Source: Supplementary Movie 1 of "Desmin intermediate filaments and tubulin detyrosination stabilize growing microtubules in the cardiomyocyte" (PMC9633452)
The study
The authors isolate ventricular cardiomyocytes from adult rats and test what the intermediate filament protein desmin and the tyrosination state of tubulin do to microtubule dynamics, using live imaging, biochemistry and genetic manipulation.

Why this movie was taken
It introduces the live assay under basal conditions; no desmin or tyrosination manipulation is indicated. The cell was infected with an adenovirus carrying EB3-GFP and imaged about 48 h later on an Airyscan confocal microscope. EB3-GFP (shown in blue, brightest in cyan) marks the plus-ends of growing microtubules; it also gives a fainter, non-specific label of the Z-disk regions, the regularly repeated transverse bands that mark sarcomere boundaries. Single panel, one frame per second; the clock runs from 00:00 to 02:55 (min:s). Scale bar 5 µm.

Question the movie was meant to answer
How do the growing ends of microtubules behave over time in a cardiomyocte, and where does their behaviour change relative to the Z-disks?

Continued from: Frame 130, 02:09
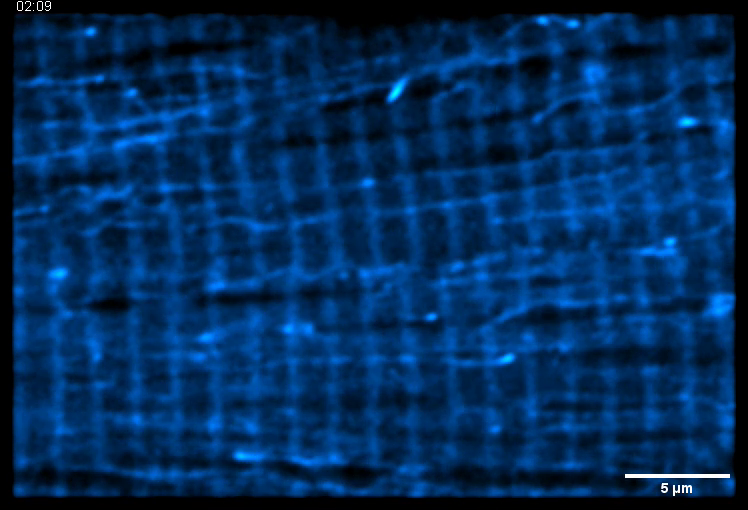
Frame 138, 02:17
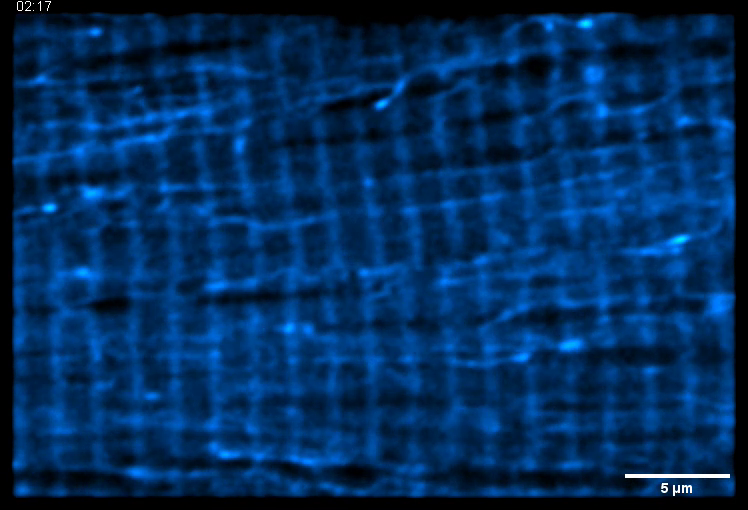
Ends leaving Z-disks grow on, but several weaken before or at the next one. The far-left end speeds up after 02:14, extends about 1.1 µm overall (8-9 µm/min), and dims in the sarcomere ahead. The bottom end advances about 0.8 µm, then its compact cap thins to a streak beside a Z-disk. Low right of centre, the end that had passed its Z-disk creeps about 0.6 µm and fades nearing the next. Ahead of it, another cap appears by 02:12 near a Z-disk and barely moves, from rescue, nucleation or focal entry.

Above centre, the bright oblique end loses some EB3 but turns along a dark gap, so the space between myofibrils probably steers it. On the right, one end brightens while growing at about 4 µm/min.

The two recent starts left of centre lose their caps by about 02:13, so both were short-lived. Another comet fades apparently mid-sarcomere, while a new one emerges between Z-disks on the lower left, so neither loss nor onset requires a Z-disk.

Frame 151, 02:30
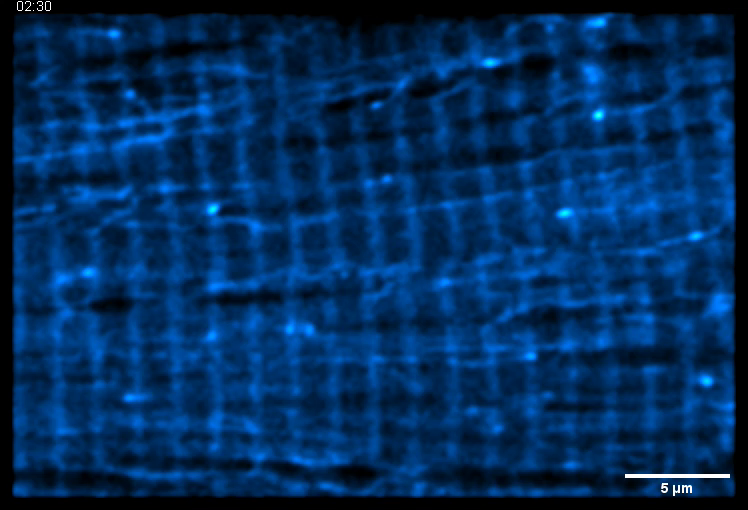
Several EB3 caps rebuild almost in place at Z-disks, so cap assembly again precedes any sustained extension. On the right, a faint shaft ending near a Z-disk gains a compact cap between about 02:24 and 02:28, yet its tip moves only about 0.25 µm. Because that shaft was already visible, rescue is likelier than new nucleation. Low right of centre, the end that had faded regains EB3 around 02:26 but creeps only about 0.35 µm, while the cap ahead of it disappears. An upper-right comet also brightens near a Z-disk and hardly moves, whereas one left of centre grows about 0.6 µm onto a Z-disk and brightens there.

The lower-left end that started mid-sarcomere shows slowing on arrival: it grows at about 7 µm/min with a brightening cap until 02:24, then at about 3 µm/min near a Z-disk, where it dims. The bright right-hand end also decelerates and loses EB3.

The oblique end above centre stalls along its gap and fades. Behind it, another end brightens and grows at about 6 µm/min on the same side of the myofibrils, sustaining turnover.

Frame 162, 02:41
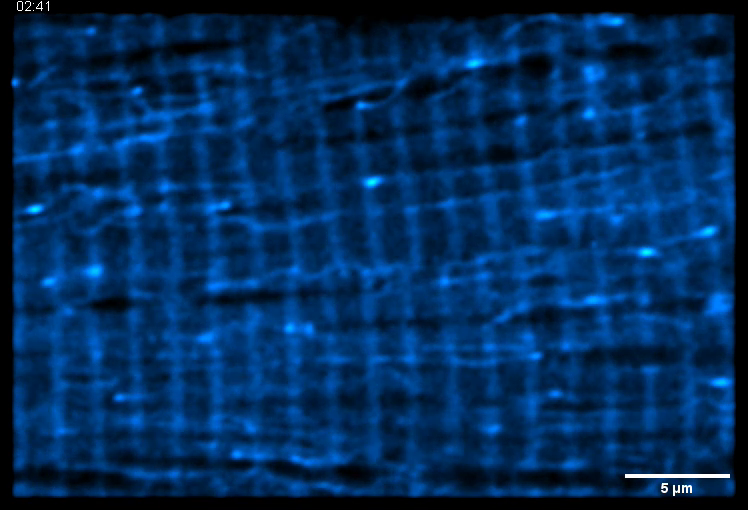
Caps that had formed at Z-disks now meet different fates, so forming a cap there does not commit an end to sustained growth. In the upper right, a stationary end loses most of its EB3 beside its Z-disk by about 02:36. Left of centre, another keeps its cap until about 02:37, then creeps about 0.5 µm and dims. On the right, an end leaves its Z-disk at about 5 µm/min but fades to a streak nearing the next.

Above centre, the oblique end revives, brightening by 02:34 and growing about 0.7 µm along its gap before dimming near a Z-disk. Low on the far right, an end dims and stalls apparently mid-sarcomere, then regains its cap and accelerates after 02:39, so pausing with recovery is not exclusive to Z-disks.

Near the centre, an end approaches a Z-disk with a strong cap; that Z-disk carries its own lasting EB3 spot, so the extra brightness on arrival need not mean a larger cap. New caps form on existing tracks, one almost in place near a Z-disk on the right from 02:36, another apparently mid-sarcomere on the far left by 02:39, both fitting rescue.

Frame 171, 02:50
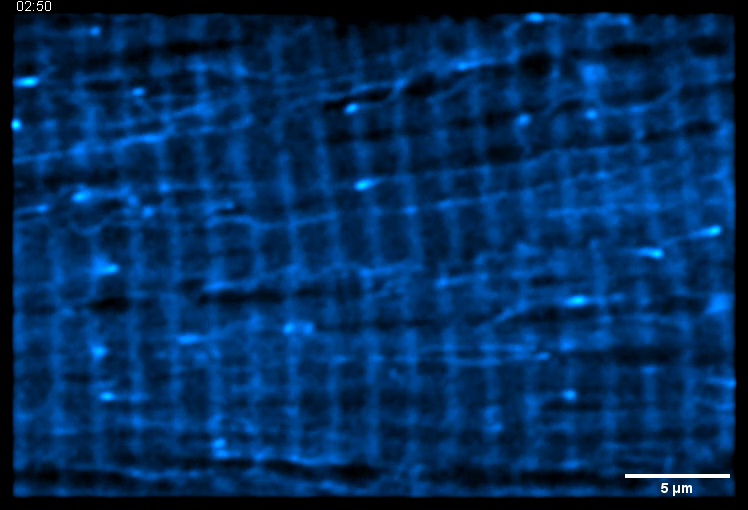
Caps on the left of the cell now rebuild at Z-disks and then extend, so some stalled ends do commit to growth. One bright end waits at its Z-disk until about 02:44, then moves about 0.5 µm off it before dimming. Above it, EB3 on a curved existing track condenses into a bright cap near a Z-disk by 02:46 and creeps a similar distance the opposite way, fitting rescue.

Nearby ends do the reverse. The far-left end advances about 0.4 µm and dims as it approaches a Z-disk, while a small comet just past another Z-disk disappears by about 02:47. On the right, a cap beside a Z-disk is lost with little advance.

Steady growth continues at about 4-5 µm/min in both directions. At the lower right, one end condenses from a streak into a bright compact cap as it moves. The bottom end slows and dims as it nears a Z-disk, just as a second cap brightens on that Z-disk from about 02:44 and grows the opposite way. The two pass each other, so these are opposed microtubules rather than one end turning.

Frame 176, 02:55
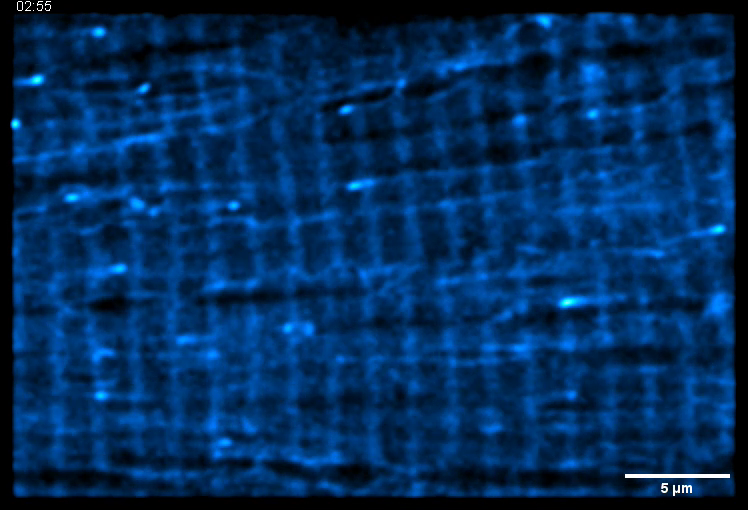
The network ends as it began, with some plus-ends extending while others lose their caps. Left of centre, the end that had dimmed just off its Z-disk grows about 0.5 µm farther (roughly 6 µm/min) with a compact cap, so this departure from a stall becomes sustained growth. The end on the curved track above it keeps growing the opposite way at about 5 µm/min. Toward the centre, a weak EB3 spot brightens by 02:54, almost in place and apparently mid-sarcomere, which fits rescue away from a Z-disk, although focal entry is possible.

On the right, one end loses its compact cap by about 02:53 but leaves a visible shaft. A lower end dims almost in place near a Z-disk, while the bright end between them advances about 0.5 µm with its cap intact.

Across the movie, caps are lost more often on approach to a Z-disk than after leaving it (56 of 88 tracked losses), but passage, mid-sarcomere losses and mid-sarcomere restarts show a modest bias, not a rule. This untreated cell cannot show whether desmin or tyrosination is responsible.

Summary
In this resting heart muscle cell, long, persistent microtubule tracks carry ends that switch within seconds among growth, pausing, shrinkage and rescue. EB3 binds the cap of a growing end, so its comets report where tubulin is being added. More than a dozen ends are active at 00:00. They grow in both directions, mostly along the long axis, in runs of about 4-7 µm/min and briefly 8-10. Many dim at or near Z-disks (00:14, 00:44), and some later leave without visible shortening (00:22, 00:52). Other cap losses lead to 0.4-1 µm of shrinkage and then probable rescue (01:03-01:08, 01:19-01:28), and two ends left of centre repeat this cycle several times. Caps often rebuild in place before extension (01:37-01:46), but some are lost again (by 02:36). Other ends cross Z-disks or run along gaps between myofibrils. New comets offset losses, so growth continues at 02:55 while sarcomere spacing stays near 1.9 µm, without contraction. Rescue, nucleation and focal entry often cannot be separated.

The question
The movie answers this partly. Growing ends advance in short runs interrupted by pauses, cap loss and restarts, and the changes are modestly biased around Z-disks. Of 88 tracked cap losses, 56 fall in the half-sarcomere before a Z-disk, where 44 would be expected by chance. Of 91 starts, 33 lie within about 0.25 µm of a Z-disk, against about 23 expected. Ends also grow about 0.6 µm/min slower just before a Z-disk than just after it. Clear cases are slowing on arrival (00:44, 02:24-02:30), departure after a stall (00:22, 00:52) and collapse (01:03, 01:19-01:22). The bias is not absolute: ends cross Z-disks (01:00), arrive with strong caps (01:59), and lose or regain caps mid-sarcomere (01:18, 02:41). The counts come from automatic tracks in one cell, some of them repeats of one microtubule, and neither desmin's nor tyrosination's role is tested.

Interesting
1. Left of centre, one end appears to reach the same Z-disk three times (about 01:15, 01:30 and 01:58) and loses its cap each time; after the first two it restarts about 0.4-0.5 µm behind, at nearly the same point. A neighbour restarts three times (00:48, 01:00, 01:13) within about 0.1 µm, in mid-sarcomere. So the Z-disk may act as a repeated barrier, while rescue may be set by a fixed point on the lattice. In vitro, growth against barriers can trigger catastrophe (PMC6035287) and lattice islands containing slowly hydrolysed GTP analogues promote rescue (PMC3260198). Confidence is moderate, because bundled microtubules could contribute. Two-colour imaging of tubulin and EB3, with CLASP2 located, would test it.

2. Caps brighten several seconds before ends advance (01:37-01:46, 02:24-02:30), so rebuilding a cap may not be enough for sustained growth, perhaps because of resistance or slow tubulin addition. Confidence is moderate, since growth out of the plane would look similar. Fast volumetric imaging with labelled tubulin would separate these.

3. EB3-rich patches left of centre and at the right edge stay in place from 00:00 to 02:55, and a smaller spot sits on a Z-disk of the long central track, where comets pass it without stopping (00:25, 02:44). The patches could be nucleation sites, such as the Golgi elements that organise microtubules in skeletal muscle fibres (PMC6759837), or merely bound or aggregated EB3. Their persistence is clear but their identity is not. Nocodazole washout with γ-tubulin and Golgi staining, plus photobleaching, would tell.

